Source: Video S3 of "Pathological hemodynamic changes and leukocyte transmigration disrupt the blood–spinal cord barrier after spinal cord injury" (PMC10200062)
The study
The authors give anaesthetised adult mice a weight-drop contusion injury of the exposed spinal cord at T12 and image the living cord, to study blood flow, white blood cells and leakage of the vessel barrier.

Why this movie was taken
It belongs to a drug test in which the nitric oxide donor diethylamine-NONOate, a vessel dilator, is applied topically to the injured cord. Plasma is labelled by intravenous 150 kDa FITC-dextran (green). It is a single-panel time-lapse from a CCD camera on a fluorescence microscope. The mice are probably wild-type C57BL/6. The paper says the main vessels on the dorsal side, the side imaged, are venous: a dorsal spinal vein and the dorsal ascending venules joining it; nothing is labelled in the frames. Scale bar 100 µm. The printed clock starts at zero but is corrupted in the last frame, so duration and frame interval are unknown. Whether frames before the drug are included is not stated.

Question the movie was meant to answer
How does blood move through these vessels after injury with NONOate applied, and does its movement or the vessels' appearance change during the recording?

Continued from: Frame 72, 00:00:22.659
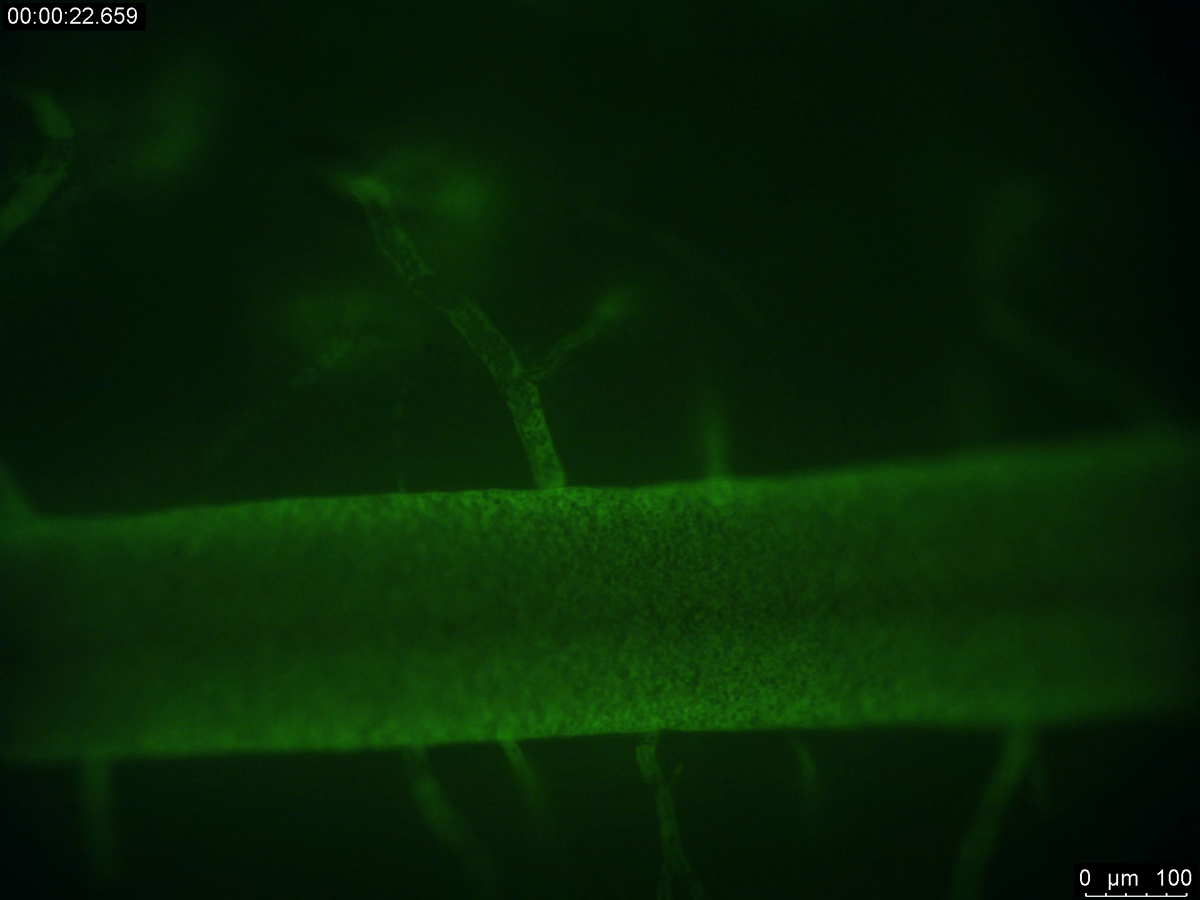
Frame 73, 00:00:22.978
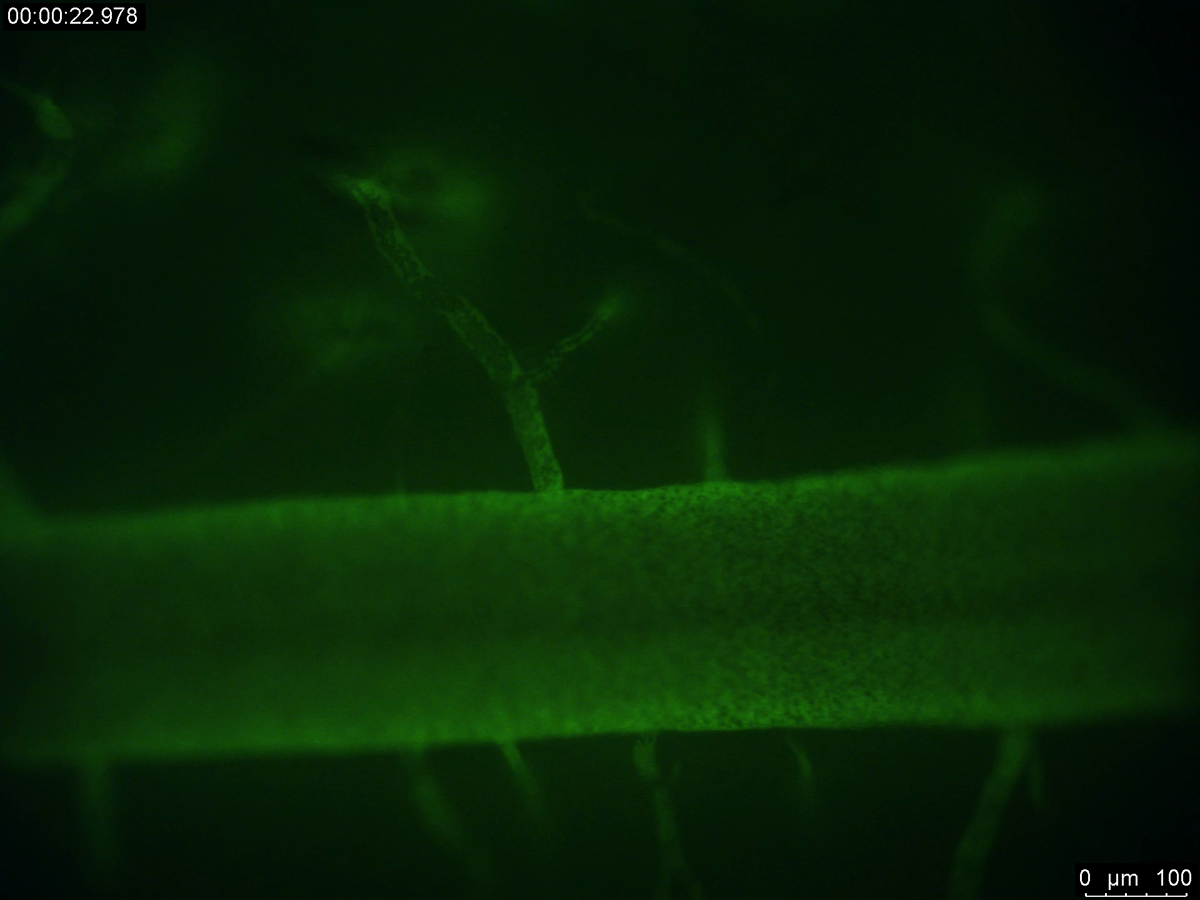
The injured cord moves again, probably with a breath, and the vein's blood probably surges with it. The sharp zone slides along the trunk away from the largest venule's junction, three views (0.96 s) after the last such jump, so that rhythm continues. The cord is also starting to swing back from its slower sway, by about 1 µm, and the faint vessel beyond the small tributary returns.

Red cells near the vein's walls now look drawn out along it, though less clearly than near 9.6 and 16.3 s. The clear sightings near 9.6, 13.4, 16.3 and 20.1 s, and now this one, all fall on the return of the sway, about every 3.2 s; weaker ones near 15.3 and 17.2 s fell on the 0.96 s jump alone. The dashes therefore seem strongest when both movements coincide. Breath-linked changes in venous outflow fit this, with some motion smear possible; coarse sampling may hide the true rates.

The largest venule's cells creep on toward the vein. Vessel calibre holds and no dextran haze spreads, so no NONOate response is visible.

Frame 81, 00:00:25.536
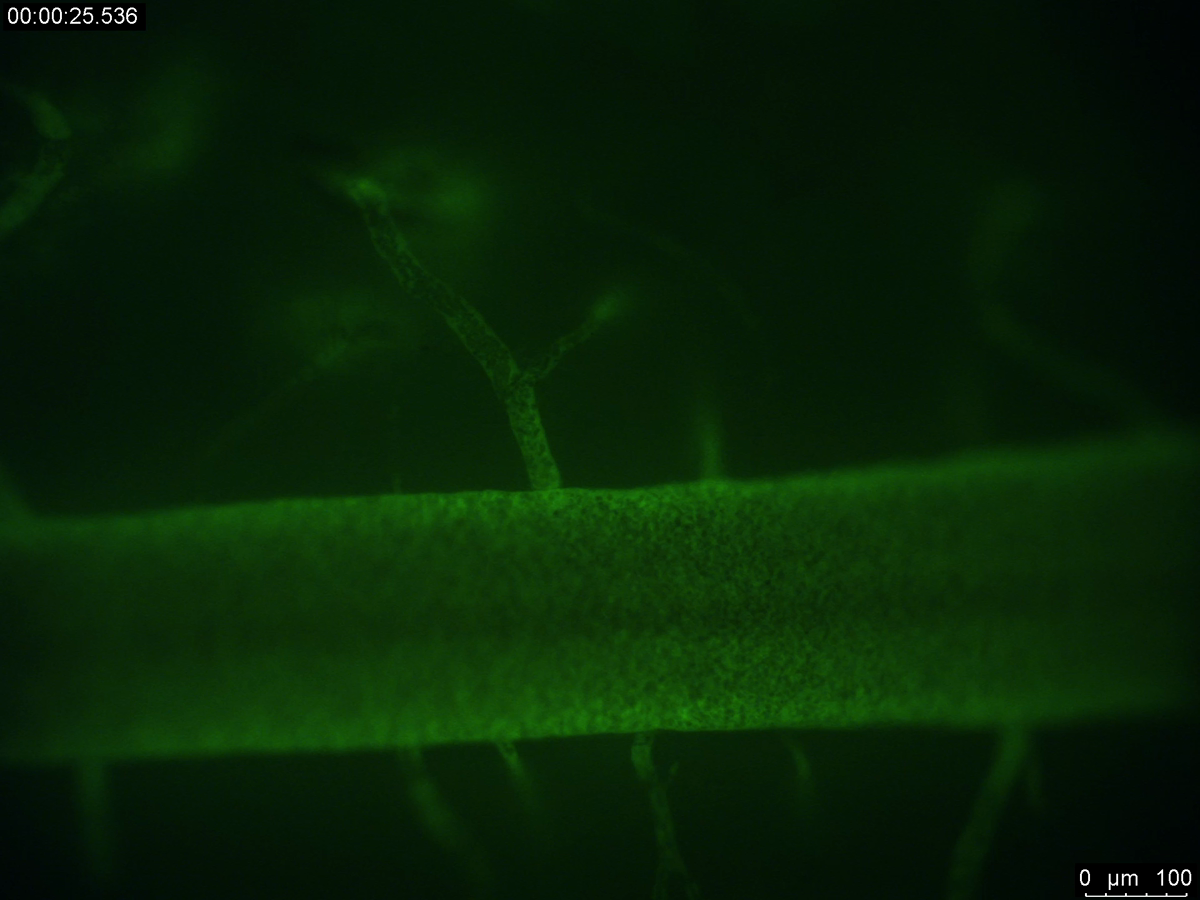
The injured cord probably moves through another breath, while its veins stay open and drain slowly. The sharp zone slides toward the largest venule's junction, jumps away again 0.96 s after the last such jump, then returns, and the cycle repeats, which supports the proposed rhythm. A 0.48 s cycle, about 125 breaths per minute, or a still faster one could also repeat every three views at this sampling.

Red cells in the vein stay mostly grainy, and the jumps bring only faint dashes; no return from the slower sway coincides with them. After the first view's advance of about 11 µm, cells move 1–7 µm per view toward the junction between jumps, at most about 20 µm/s. At each jump the pattern is lost, so the vein's blood may advance in brief surges with near-stasis between them. In the largest venule, the cells are well resolved near the vein and the same arrangement creeps about 9 µm toward it over this interval, again near 3 µm/s.

The dim break in the largest venule brightens gradually over several views while cells creep through it, which is too slow for the focus jumps and argues against a clot. Vessel calibre holds and no dextran haze spreads, so by 25.5 seconds no NONOate response is visible.

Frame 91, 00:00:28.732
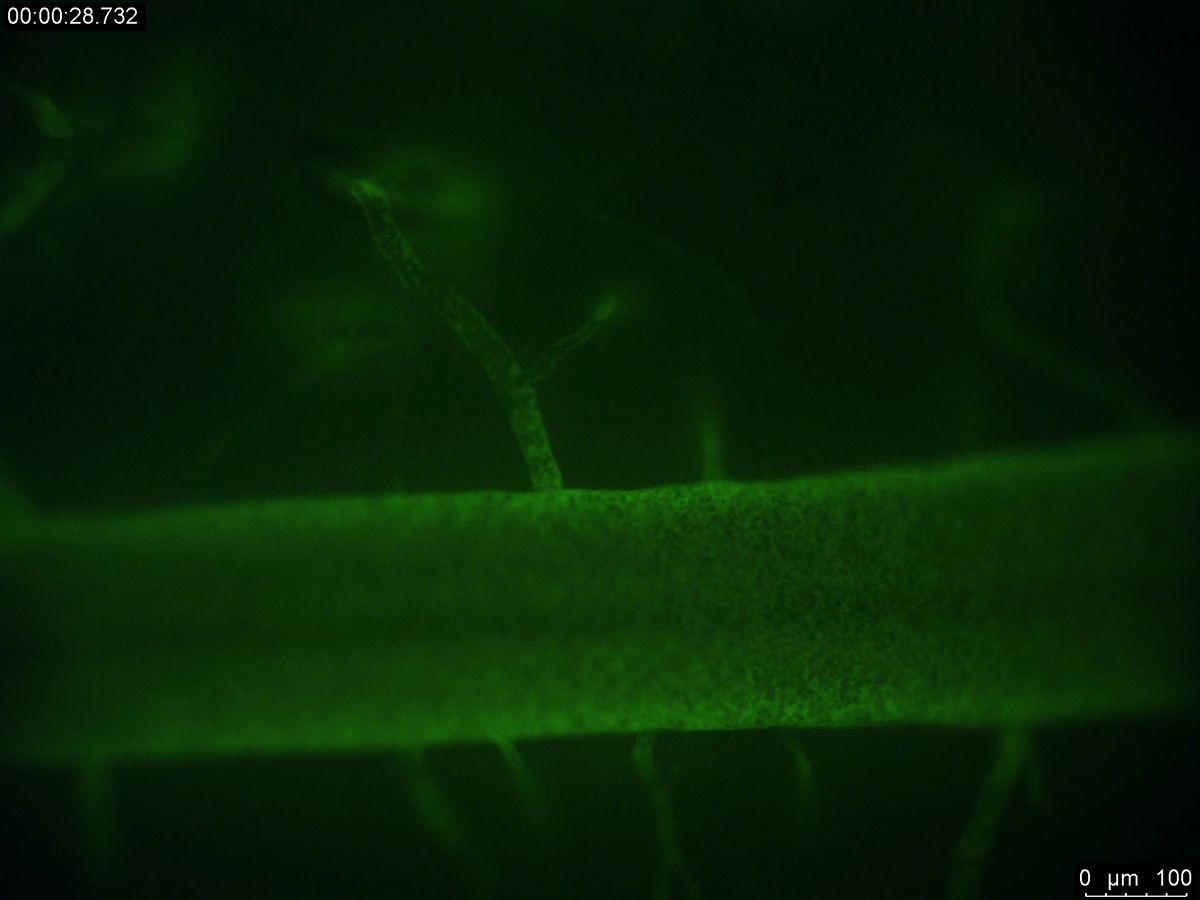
The injured cord probably keeps moving with each breath, while its veins stay open and drain slowly. The sharp zone moves away from the largest venule's junction near 25.9, 26.8, 27.8 and 28.7 s, returning toward it in between, so the 0.96 s repeat persists, though the true rate could be faster. The slower sway also recurs near 26.2 s, about 3.5 s after the last.

As the cord swings back from that sway, red cells in the vein are at most slightly drawn out near 26.5 s, more weakly than on earlier returns; the other jumps bring no clear dashes. Between jumps, the vein's cells barely progress: they shift 0–3 µm per view away from the junction or about 5 µm toward it. The largest venule's cells keep creeping toward the vein at about 3 µm/s, and those in the opposite venule at about 20 µm/s.

With the final displacement, the faint vessel beyond the small tributary reappears while the thin branch on the largest venule's opposite side fades. Their opposite changes fit tissue shifting through focus better than blood being redirected between them. The small tributary shows plasma along its walls around a cell-rich core, as before. Vessel calibre holds and no dextran haze spreads, so no NONOate response is visible by 28.7 seconds.

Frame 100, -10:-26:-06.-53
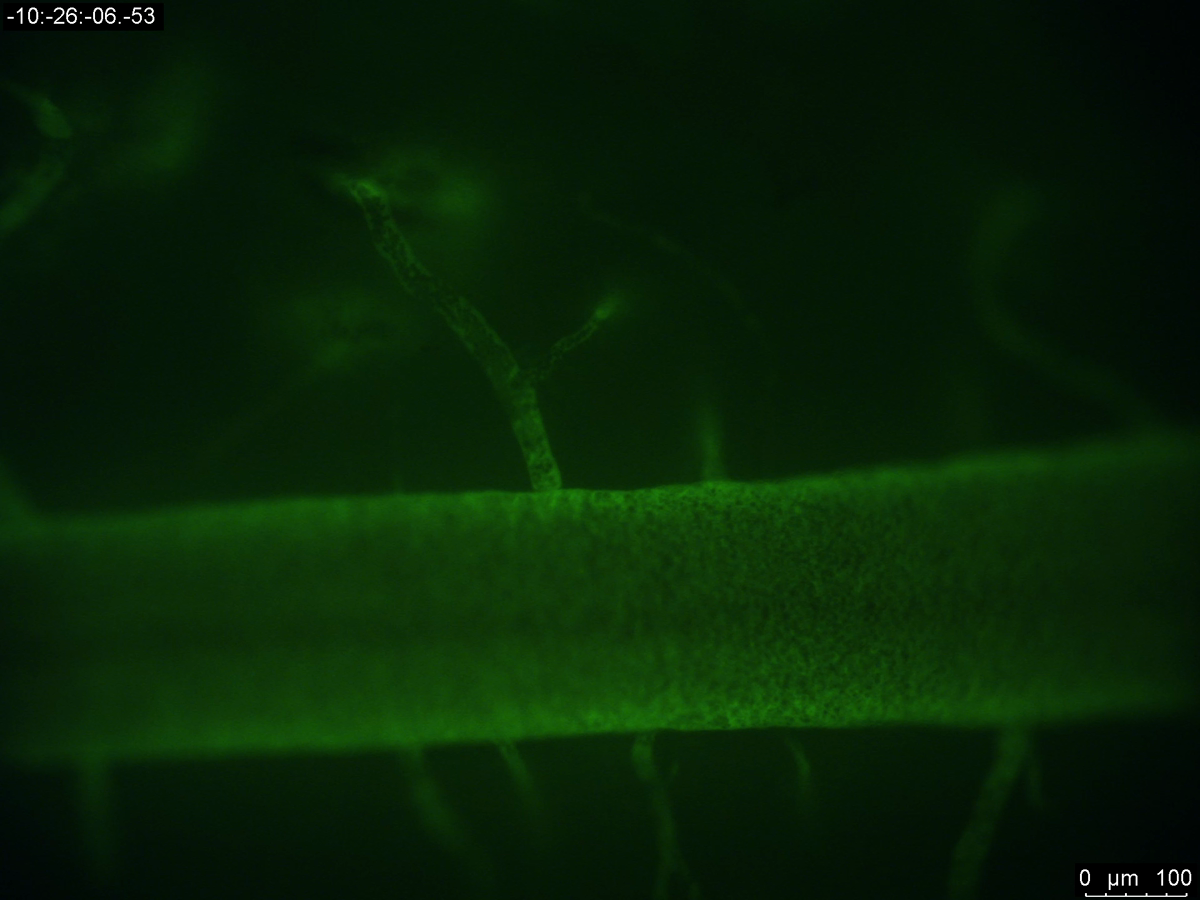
The injured cord keeps moving, probably with each breath, to the end, while its venules drain slowly. The sharp zone sits away from the largest venule's junction at 28.7, 29.7 and 30.6 s, returning toward it in between, so the 0.96 s repeat holds. The final view, three views later, is displaced again; its clock is corrupted, so only the view count supports the timing.

Red cells in the vein are slightly drawn out near 29.4 s, when the cord swings back from another sway and the zone lies nearer the junction. This fits the link between dashes and the return of the sway, whatever the focus position. Otherwise the vein's cells are grainy and move 0–6 µm per view in either direction between jumps, which is close to stasis, while the largest venule's cells still creep toward the vein at about 3 µm/s.

Over at least 31 s, the vein and venules keep their calibre, venous drainage stays very slow, and no gross dextran leak or sustained flow change appears. Without a known pre-drug baseline, this cannot show whether NONOate had already acted, acted on upstream arterioles, or helped cause the slow flow.

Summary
Venules collect blood from the cord's capillaries and pass it into a large dorsal vein, driven by the arterial-to-venous pressure drop. Nitric oxide from NONOate relaxes smooth muscle and pericytes; because venous walls have little muscle, it may alter venous flow mainly by widening upstream vessels or lowering driving pressure. In this injured cord, the dextran-filled trunk (about 240–265 µm wide, probably the dorsal spinal vein) and its branches stay open from 0 s to at least 31 s, but blood moves very slowly. Red cells, dark because they exclude dextran, keep their arrangement in the largest venule and creep toward the vein at a steady 3 µm/s or so; they move at roughly 10 µm/s in the small tributary and 20 µm/s in a venule on the opposite flank. In uninjured cord even capillary cells average about 1 mm/s (PMC11014502). Near-surface cells in the vein move in uneven steps, at most tens of µm/s when they can be followed, mainly toward the largest venule's junction but with brief reversals. They draw out into dashes near 9.6, 13.4, 16.3, 20.1 and 23.0 s, with weaker cases near 15.3, 17.2, 26.5 and 29.4 s. The cord shows two rhythms, a focus shift about every 0.96 s and a 4–5 µm sway about every 3.2 s, probably from breathing or heartbeat. Calibre holds and no new dextran haze spreads into the tissue.

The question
The movie answers this partly. Blood drains from the venules into the vein, but the venules are close to stasis throughout. The vein's blood advances in starts: cells shift only 0–15 µm between many views 0.32 s apart, go about 12–15 µm the other way during several outward sways of the cord (9.3, 16.0 and 22.7 s), and streak on its return (16.278 s). Its pattern is lost at most focus jumps, so faster surges there cannot be measured. Vessel appearance shows no sustained change: the frames at 0, 9.893, 16.278 and 22.659 s and the final frame show the same calibre and no gross leak, differing mainly in focus. Without a known pre-drug baseline, the movie cannot show whether NONOate slowed the flow, failed to restore it or had no effect.

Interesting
First, the vein's blood sloshes with the cord: it goes backward on the outward sway and streaks on the return, while the largest venule creeps on unaffected. A breathing-linked pressure swing in the vein may drive both, though motion smear and coarse sampling limit this. Confidence is moderate. Imaging at 100 frames per second or more while recording respiration and ECG, with beads fixed to the cord to measure motion, would test it.

Second, neighbouring venules drain at different speeds, about 3, 10 and 20 µm/s, into the same vein. Inflow resistance probably differs between them, perhaps through injured or constricted upstream vessels. Confidence is high that the largest venule is slow and moderate for the other two; the cause is a guess. At such low shear red cells tend to aggregate (PMC6842957), which could thicken the blood further. Line scans with labelled red cells before and after NONOate, with arterial pressure recorded, could separate drug from injury.

Third, the largest venule has a dim break midway that fades and returns at the same place. Cells creep through it at the same speed as elsewhere, so it is not a blocking clot; a dip in the vessel or overlying material is more likely. Two-photon depth stacks with platelet, fibrin and leukocyte labels would distinguish these.

